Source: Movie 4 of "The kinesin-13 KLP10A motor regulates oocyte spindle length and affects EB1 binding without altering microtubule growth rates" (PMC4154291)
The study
The authors reduce the kinesin-13 motor KLP10A, a microtubule depolymerizer, in Drosophila oocytes and examine the meiosis I spindle, cortical microtubules and the behaviour of the microtubule plus-end protein EB1.

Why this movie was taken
It is a photobleaching assay on a live late stage 13 klp10A RNAi knockdown oocyte. EB1-GFP (shown in grey) labels spindle microtubules. Single panel, confocal, 22°C. According to the methods, three prebleach images are followed by four bleach scans of a circular region and 297 recovery images about 122 ms apart (roughly 36 s). The white circle presumably marks the bleach spot; spots of 1 or 0.5 µm radius were used, and which one is used here is not stated. No clock or scale bar; the flat grey and black areas outside the image appear to be padding.

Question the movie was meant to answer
How does EB1-GFP signal in the circled region behave over time after bleaching?

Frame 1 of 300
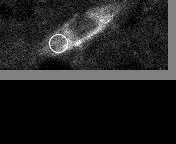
The oocyte has built its meiosis I spindle, and EB1-GFP is riding on its microtubules. Drosophila oocytes do this without centrosomes: from other work, microtubules form around the chromosomes, and motors and crosslinkers then bundle them and taper the ends into poles. KLP10A normally removes tubulin from microtubule ends, which helps limit spindle length. With KLP10A reduced, microtubules should shrink less readily.

EB1 favours the freshly added tubulin at growing plus ends, where in other systems each molecule stays for about a second or less before returning to the cytoplasm. Bleaching therefore asks how quickly unbleached EB1 replaces bound EB1, and how much is replaceable. Recovery combines binding and release, diffusion and new microtubule growth.

This should be a prebleach image, since EB1-GFP still fills the circled region near one spindle end. EB1 is densest in a long bundle along one flank and at the opposite end, with a fainter bundle on the other flank. Between them lies an EB1-poor core, probably where the chromosomes exclude microtubules, although DNA is not labelled. EB1 also extends weakly past the circle, so the spindle probably continues beyond it. The dim cytoplasmic signal is consistent with a soluble pool that could supply replacement EB1.

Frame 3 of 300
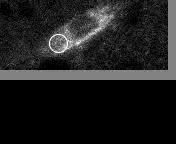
The spindle holds its place and form over these three frames, which span about a quarter of a second if the prebleach images were taken at the recovery rate. EB1-GFP still occupies the circled region, the flank bundle and the opposite end, and the core remains EB1-poor, so this serves as the baseline for judging recovery. All regions, cytoplasm included, nevertheless lose about 5 to 15% of their signal together, so ordinary imaging probably already bleaches some GFP. The baseline itself is therefore slightly falling.

A stable pattern does not mean that the same EB1 molecules stay put. Binding and release are probably roughly balanced, which keeps occupancy nearly constant while individual molecules turn over, and only bleaching can expose that exchange. Microtubule growth would also be hard to see here: at the roughly 0.1 to 0.3 µm per second typical of other cells, a plus end would advance less than 0.1 µm, below confocal resolution. The shifting grain along the bundle is therefore better read as detection noise than as moving EB1 comets.

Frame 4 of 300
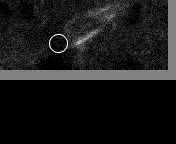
The spindle has just lost most of its visible EB1-GFP at the circled end, because the laser has destroyed GFP there. The microtubules have probably not come apart: bleached EB1 should still bind and leave plus ends but is now invisible, and the neighbouring flank bundle keeps its position and line. The circled region falls to about a tenth of its baseline, below the surrounding cytoplasm, so its soluble EB1 is dark too and little unbleached EB1 has yet returned.

EB1-GFP also fades outside the circle, but not in order of distance. The bright flank bundle loses only about a fifth to a quarter, even near the circle, whereas the fainter flank, the tip beyond the circle and the far opposite end each lose about half or more. Stray light, or bleached EB1 diffusing out during the four scans, should act most strongly close by, so a small focus or tilt change probably accounts for part of the loss at the far end. If the unbleached pool really has shrunk as well, the circle could refill only to a lower ceiling, so recovery must be judged against the rest of the spindle.

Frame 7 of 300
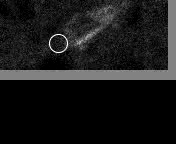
The circled end of the spindle is already regaining EB1-GFP, about 0.4 second into recovery. The region climbs from about a tenth to about a quarter of its baseline, clearly above the flicker, and more on its spindle-facing side. No filament can be made out inside the circle, so the first return is probably largely soluble EB1 diffusing in; in other cells free EB1 crosses a micrometre in well under a second. Yet the circle is now somewhat brighter than the cytoplasm around the spindle, so some of the returning EB1 is probably already bound, or lies on microtubules just out of focus.

The flank bundle keeps its line but loses about a seventh of its brightness near the circle. Bound fluorescent EB1 may be swapping with bleached EB1 from the surrounding pool, which would fit rapid turnover, but a slight focus change is equally possible. The opposite end, far from the bleach, is gaining rather than losing signal. Nothing here indicates that microtubules have grown into the circle or slid toward it.

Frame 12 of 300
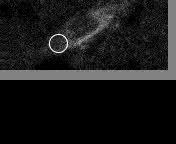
The bleached end of the spindle is regaining EB1-GFP, now in a pattern that suggests binding to microtubules as well as diffusion. By about one second into recovery, the circle is still far below its starting level, but its spindle-facing side is brightening. The gap beside the flank bundle is filling, and a faint trace lies beyond the circle along the spindle's line. Soluble EB1 alone should spread evenly, so this alignment, though near the noise, suggests that microtubules survived the bleach and are exchanging dark EB1 for fluorescent EB1.

New growth is an unlikely main source: crossing that gap in about 0.6 second would take roughly 0.7 to 1.3 µm per second, depending on the spot size, well above typical plus-end speeds. The flank bundle's bright end becomes more even while the bundle itself persists. This could reflect mixing of bleached and unbleached EB1, but its slightly more curved line leaves a small spindle or focus shift possible.

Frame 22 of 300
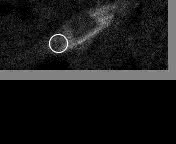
About 2.2 seconds into recovery, the bleached end of the spindle is becoming continuous with the rest as fluorescent EB1 re-labels microtubules in and around the circle. The bright flank bundle now reaches the circle's edge instead of fading out in the gap, and the zone between the flanks fills as well. The fainter flank itself has hardly changed. A bundle refilling along its old line, while the core stays EB1-poor, favours binding to surviving microtubules over simple diffusion. Plus-end growth may contribute, but it is unlikely to fill the gap and the convergence zone together this quickly.

Inside the circle EB1 keeps pace with the gap, rising from about 40% to about half of its baseline since one second, still more on the spindle-facing side, though no bundle stands out in single frames. Such speed fits EB1 that binds briefly. In the same kind of spindle, γ-tubulin, which binds weakly, recovers with a half-time near 1.1 seconds (PMC3022845). The opposite end is also brightening, so part of the early change may be shared by the whole spindle. The flank's curvature at frame 12 has not persisted, so it was probably minor wobble rather than spindle reshaping.

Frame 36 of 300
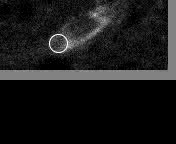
About 3.9 seconds into recovery, the fast phase of EB1's return to the bleached region is ending. Inside the circle EB1 rises only from about 51% to 57% of its baseline, after reaching half of it in little more than two seconds. The near end of the flank bundle, patchy at first, now meets the circle's edge at close to the brightness of the bundle's middle.

Free EB1 should already have had time to diffuse across so small a spot, so simple diffusion probably no longer sets the pace. The slowing could mean that exchange is nearing balance with a pool that the bleach made dimmer. That is plausible, because relative to the whole spindle the circle is already at more than four-fifths of its starting share. A remaining slow part could reflect bound EB1 that is released slowly, or repeated rebinding among densely packed microtubules.

The flank holds its position, with no sign of sliding into the circle. The opposite end has meanwhile regained about a third of the signal it lost at the bleach and now levels off, either because fluorescent EB1 is redistributing through the spindle or because focus is settling. The fainter flank gains only slightly.

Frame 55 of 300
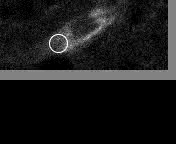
About 6.2 seconds into recovery, fluorescent EB1 is re-labelling the second side of the bleached spindle end. The fainter flank next to the circle brightens by about a third from about 4.6 seconds onward and stays brighter, having lagged well behind the main flank. Because this flank carried EB1 before the bleach, fluorescent molecules are probably replacing dark ones on surviving microtubules, although a slight tilt bringing it into focus could add to the gain.

Inside the circle EB1 creeps upward and evens out between its two sides along the spindle's length. Taken over the whole interval, it is arranged in faint bands running roughly along the spindle's axis, brightest on the main-flank side. Evenly spread soluble EB1 should leave no such pattern, so microtubules probably still pass through the bleached spot, although no band is bright enough to see in one frame. The adjacent dark patch, which appears to exclude EB1, stays dark, so a general rise in background is an unlikely cause.

The main flank holds its line, but its junction with the circle is more diffuse than at 3.9 seconds, so the brightness there was partly fluctuation. With no bright segment entering the circle, exchange explains the refilling better than microtubule sliding.

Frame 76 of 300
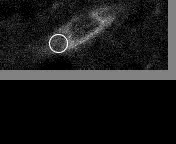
About 8.8 seconds into recovery, fluorescent EB1 is evening out along the main flank bundle as its bleached end is re-labelled. The dim stretch beside the circle fills gradually, and the bundle now reaches the circle's edge as a thin, nearly straight line, while its middle has lost its bright patch. The fainter flank keeps its gain and can be followed farther from the circle.

The bundle's bright section extends toward the circle at roughly 0.2 to 0.5 µm per second, depending on the spot size. That is near plus-end growth speed, so this stretch is weaker evidence against growth or sliding than I suggested earlier. Plus-end growth toward this pole is possible, because the study's companion movies describe EB1 particles moving both poleward and equatorward in these spindles. Exchange remains my preferred reading, because this segment carried EB1 before the bleach and the front is broad rather than a compact spot. Slight straightening or refocusing could contribute.

Inside the circle, EB1 changes little and shows no bundle in single frames, so recovery there has slowed sharply; a plateau is not yet established.

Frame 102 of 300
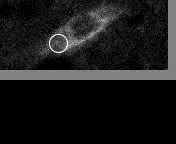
About 12 seconds into recovery, fluorescent EB1 is still returning to the bleached spindle end, now on both sides of the circle. Inside it, EB1 becomes a little denser and stays so over roughly the last second, so the near-stall in my last note was not a plateau. Beyond the circle, a faint extension along the spindle's axis also strengthens, most clearly in the last half second. It carried EB1 before the bleach, so surviving microtubules are probably being re-labelled from the soluble pool as well as from the rest of the spindle, although refocusing could contribute to so late a gain.

Between the two flanks, EB1 has filled the area where they converge on the circle, as expected if the bleach hit a tapering pole. The core and the dark patch stay EB1-poor, arguing against a general brightening. The main flank again bows around the core, so its earlier straightness was probably wobble, and its bright patches shift without a steady poleward movement.

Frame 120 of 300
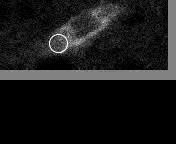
About 14 seconds into recovery, fluorescent EB1 has become concentrated on both flanks just outside the bleached zone, while EB1 inside the circle edges up by only about 5% over these 2.2 seconds. On the main flank, a broad bright stretch near the circle persists from about 12.7 seconds onward without advancing into it, and the fainter flank's near end also stays bright. The stretch probably marks many EB1-binding sites, such as growing plus ends or densely bundled microtubules. Its fixed position does not rule out poleward tubulin flux, because EB1 that turns over quickly would not travel with the lattice.

Microtubules that taper or leave focus toward the pole would offer fewer sites inside the circle, so its dimness need not mean that bound EB1 is immobile. A depleted fluorescent pool remains possible, and a plateau needs longer observation.

The extension beyond the circle gives back the sharp rise I reported at 12 seconds, so that peak was probably fluctuation or focus. It still stays well brighter than in the first second, so re-labelling beyond the bleached spot is real even if its latest surge was not.

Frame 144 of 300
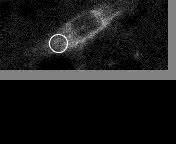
About 17 seconds into recovery, EB1 outlines a nearly closed cage around the EB1-poor core, as expected if microtubule bundles wrap a compact chromosome mass. The core is not empty: a faint streak of EB1 runs through its middle along the spindle's axis. It was already there before the bleach, so it may be microtubules passing between or over the chromosomes. Over roughly the last half second, a thin line of EB1 joins the fainter flank to the opposite end, where bundles also look sharper. Changes appearing together in distant places suggest a slight focus or tilt change more than rapid assembly.

Inside the circle, EB1 climbs by about 9% in this interval, so recovery there has not stopped. The gain lies in faint parallel bands aligned with the spindle, visible when the interval is taken as a whole, which suggests binding to microtubules crossing the spot. A focus change could contribute. The main flank's bright stretch near the circle lasts for about two seconds, then softens slightly.

A small EB1 spot also emerges in the cytoplasm away from the spindle from about 15 seconds and creeps toward the spindle by a few tenths of a micrometre at most while brightening. It could be a growing end, a short microtubule or an EB1 cluster carried by slow flow.

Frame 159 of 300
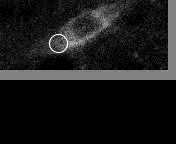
By about 19 seconds into recovery, EB1 occupancy on the spindle as a whole looks close to steady: the main flank again carries fluorescent EB1 right up to the bleached zone, while the circle gives back about 6% of its signal over these 1.8 seconds. Part of the last gain was therefore transient, probably focus or tilt. The flank's near end stays bright from shortly after the last note onward, so the softening I described there was temporary. It still stops short of a clear bundle inside the circle, consistent with fewer in-focus binding sites toward a tapering pole, although slowly exchanging EB1 or a depleted pool would look similar.

The sharp line on the fainter flank and the crisp bundles at the opposite end blur again within about half a second, while the core stays EB1-poor. That favours focus or tilt over new assembly.

The cytoplasmic EB1 spot is at its brightest and moves less than about 0.1 µm. A plus end growing in the focal plane at typical speeds should have moved 0.2 to 0.5 µm, so during this interval a slow cluster, a paused end or an end growing out of plane is likelier.

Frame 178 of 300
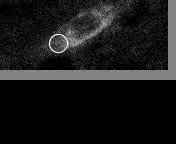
About 21 seconds into recovery, the spindle keeps its form while fluorescent EB1 spreads more evenly along the main flank. From roughly 20 seconds the bundle reads as a nearly unbroken arc from the bleached zone to the opposite end, where before it had separate bright stretches. EB1 probably redistributes as binding sites turn over along staggered microtubules, though a small focus shift would also smooth the bundle. A patch where the fainter flank nears the circle also brightens and lasts about 0.7 second, too briefly to call new growth.

Inside the circle EB1 stays diffuse and slips slightly lower. The near-steady state therefore holds, but this alone cannot separate immobile EB1 from sparse sites or a depleted pool.

The cytoplasmic EB1 spot fades between about 19.5 and 21 seconds, and moves toward the spindle as it does so, by roughly 0.2 to 0.5 µm depending on the spot size. That weakens my reading of a stationary cluster: the pace fits a growing plus end, which would then be leaving the focal plane or losing its EB1, although the spot is faint by now and slow cytoplasmic flow remains possible.

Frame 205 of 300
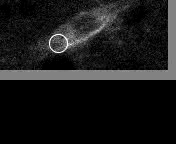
About 24.5 seconds into recovery, the main flank sharpens toward the opposite end while it broadens near the bleached pole. From about 23.4 seconds the flank's middle reads as a thin line and its far part gains EB1, whereas the section near the circle loses about a tenth of its peak brightness and widens. EB1 also stays spread through the area between the two flanks next to the circle. Motors and crosslinkers could draw microtubules together at one place and splay them at another, but a small tilt or focus shift better explains one part sharpening as the pole broadens.

Inside the circle, EB1 recovers the small amount it lost over the last few seconds, with no distinct bundle in single frames, so any net recovery there is slow. The extension beyond the circle stays as it was. The core and dark patch stay EB1-poor, and no bright segment travels from the flank into the circle, so local exchange remains the simplest explanation for the EB1 seen there.

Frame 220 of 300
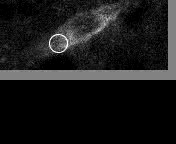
About 26 seconds into recovery, EB1 inside the circle rises again, by about 8% overall and about 20% on its spindle-facing side, most clearly from about 25.5 seconds. The gain is well above flicker and argues against calling recovery complete at 19 seconds. Its source is less clear: the gap and the main flank's near end lose EB1 over the same time, so slow re-labelling of surviving microtubules may be mixed with a slight shift or spreading of the pole into the circle. A brief bright patch just inside the circle's edge does not continue inward, so it gives no evidence for a growing end or sliding bundle.

The main flank's middle stays a thin line, so the sharpness I noted at 24.5 seconds lasts, but its section near the pole widens further and looks partly split at the end. Bundles there may be splaying, or tilting so that more of them come into view. The faint extension beyond the circle strengthens a little, supporting microtubules continuing past the bleached zone, and the core stays EB1-poor.

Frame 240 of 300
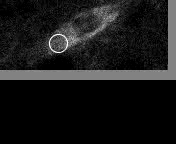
At about 29 seconds into recovery, fluorescent EB1 sits in a broad wedge where the two flanks converge on the bleached pole. Inside the circle, the spindle-facing gain of the last note mostly reverses while the outer side rises, so EB1 there becomes more even with little net change over these 2.4 seconds. An even distribution would fit exchange approaching balance, but it still cannot separate sparse binding sites from slowly exchanging EB1 or a depleted fluorescent pool.

The main flank's split is gone within about 0.4 second, but its section near the pole stays broad while the middle stays thin, so the change of form near the pole is lasting rather than a flicker. Along the middle, a stretch rich in EB1 shifts slowly away from the bleached pole, leaving a dimmer stretch behind it. That could be plus ends growing toward the equator, or a bundle rising gradually out of focus from one end. A thin arc of EB1 returns intermittently along the core's edge on the fainter flank, so its microtubules probably persist. EB1 patches beside the circle brighten and disperse without advancing into it, giving no sign of sliding or sustained growth into the bleached zone.

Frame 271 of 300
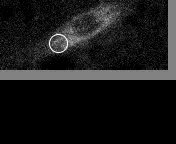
By about 33 seconds into recovery, EB1 exchange at the bleached pole looks close to balance: over these 3.8 seconds the circle dips slightly and returns to where it began, and stays dimmer than the convergence zone beside it. A grainy brighter patch inside the circle appears only at the end, so it is not yet evidence of a re-formed bundle.

Just outside the circle, where the flanks meet, EB1 gathers into a compact bright patch from about 30 to 31.5 seconds, then spreads into a short band continuous with the main flank. The patch never advances into the circle. Crowded microtubule ends or overlapping bundles there probably offer many EB1 sites, though focus could also sharpen it.

The middle of the main flank dims by about a sixth, while its far part and the opposite end keep their EB1 and the near part gains. The EB1-rich stretch of the last interval continues away from the bleached pole, at roughly 0.1 to 0.2 µm per second overall depending on the spot size, with the dim stretch following it. That speed is typical of growing plus ends and would fit the equatorward EB1 movement described in the study's companion movies, but a progressive tilt of the bundle could look the same. The spindle's total EB1 is unchanged, so imaging bleaching is not what dims it.

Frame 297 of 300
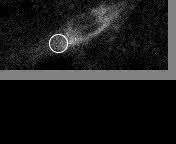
By about 36 seconds, near the end of the recording, EB1 inside the circle is creeping up again, by about 5% overall and about 14% on its spindle-facing side over these 3.2 seconds. Last note's grainy patch does not develop into a bundle visible in single frames, and the circle remains dimmer than the zone beside it. There EB1 remains concentrated where the flanks converge, brightest at the main flank's end from about 34.5 seconds, without advancing inward.

The main flank stays a continuous curved bundle, but its middle keeps the lower level it reached at 33 seconds, so that dimming was not a brief loss of focus. The fainter flank's arc fades as the main flank stays sharp, which suggests tilt.

Overall, EB1 was replaced mostly within the first few seconds, on microtubules that probably survived, and then crept up slowly and unevenly. The circle's EB1 remains below its baseline, but so does EB1 over the rest of the spindle. The deficit therefore looks more like a smaller fluorescent pool, or a changed focus, than EB1 held back in the circle. KLP10A's contribution needs the wild-type comparison.

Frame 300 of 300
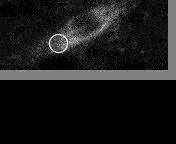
The spindle ends the recording essentially unchanged: over these last 0.4 second, fluorescent EB1 inside the circle varies only within flicker, around its highest level since the bleach, and shows no bundle. EB1 stays concentrated just outside, where the flanks converge. The main flank keeps its curved line around the EB1-poor core.

A short stretch of the fainter flank's arc reappears along the core's edge in the last two frames. The fading I described at 36 seconds was therefore brief. At typical plus-end speeds a microtubule would grow less than about 0.1 µm in this time, so existing microtubules coming back into focus, or rebinding of EB1, are likelier than new assembly.

The recording thus closes with the circle at nearly four-fifths of its starting fluorescence, most of it regained in the first few seconds. Because the spindle as a whole ends at about three-quarters of its own starting level, the circle has regained roughly its original share of spindle EB1. That fits exchange on surviving microtubules with little sign of a locked fraction, but these frames cannot show whether losing KLP10A changed its rate or extent.

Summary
In this oocyte, probably KLP10A-depleted, microtubule bundles flank an EB1-poor core, presumably the chromosomes, and converge toward the circled end. From other work, EB1 binds growing plus ends briefly (half-life about 0.24 second in HeLa cells, PMC4791250) and exchanges with a soluble pool, so bleaching reveals turnover that a stable pattern hides.

Before bleaching (frames 1-3), EB1-GFP filled the circled region. At frame 4 it fell to about a tenth there, and the rest of the spindle dimmed by about a fifth to a half, the far end more than the nearby main flank. EB1 then returned quickly: to about a quarter of its baseline by 0.4 second, half by about 2 seconds and 60% by 4.5 seconds. The main flank refilled first, and the fainter flank followed from about 4.6 seconds. Later the circle crept upward unevenly, with gains near 17, 26 and 34-36 seconds and partial losses between them. Taken over several seconds, EB1 inside it forms faint bands along the spindle's axis, suggesting re-labelled surviving microtubules. No compact bright segment was seen to enter the circle, and the spindle kept its overall form.

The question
EB1-GFP in the circle falls almost to black, returns mostly within about 4 seconds (half of that fast rise in about 1 second), then rises slowly to nearly four-fifths of its baseline. Frames 1, 4, 12, 36, 144 and 300 show this course. The whole spindle ends at about three-quarters of its own baseline, so relative to the spindle the circle recovers essentially fully, with little sign of an immobile fraction. The exact half-time depends on the reference region, because focus or tilt probably changed at the bleach. The companion wild-type movie also regains its share of spindle EB1 within about 10 seconds, though its circle rises less in the first 1 to 2 seconds. With one oocyte each and different dimming outside the spot, this cannot establish KLP10A's role.

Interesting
First, from about 25 to 31 seconds an EB1-rich stretch of the main flank shifts away from the bleached pole at roughly 0.1 to 0.2 µm per second, followed by a dimmer stretch. Growing plus ends heading toward the equator would do this, and the study's companion movies report EB1 particles moving both poleward and equatorward; progressive tilt could mimic it. Confidence is moderate for the shift and low for its cause. Faster volumetric EB1 tracking would test it.

Second, a faint EB1 streak runs through the middle of the core along the spindle's axis, before and after the bleach, and is not evident in the one wild-type FRAP movie. It could be microtubules between or over the chromosomes. The streak is clear, its cause uncertain; DNA and tubulin labels would show where it lies, and more spindles whether KLP10A matters.

Third, a cytoplasmic EB1 spot appeared at about 15 seconds, crept toward the spindle by about 0.3 to 0.5 µm in all, and faded by about 21 seconds. It stands well above noise, and could be a slow or out-of-plane plus end or a drifting cluster. Imaging with labelled tubulin, with and without KLP10A, could show whether such ends pause more often.

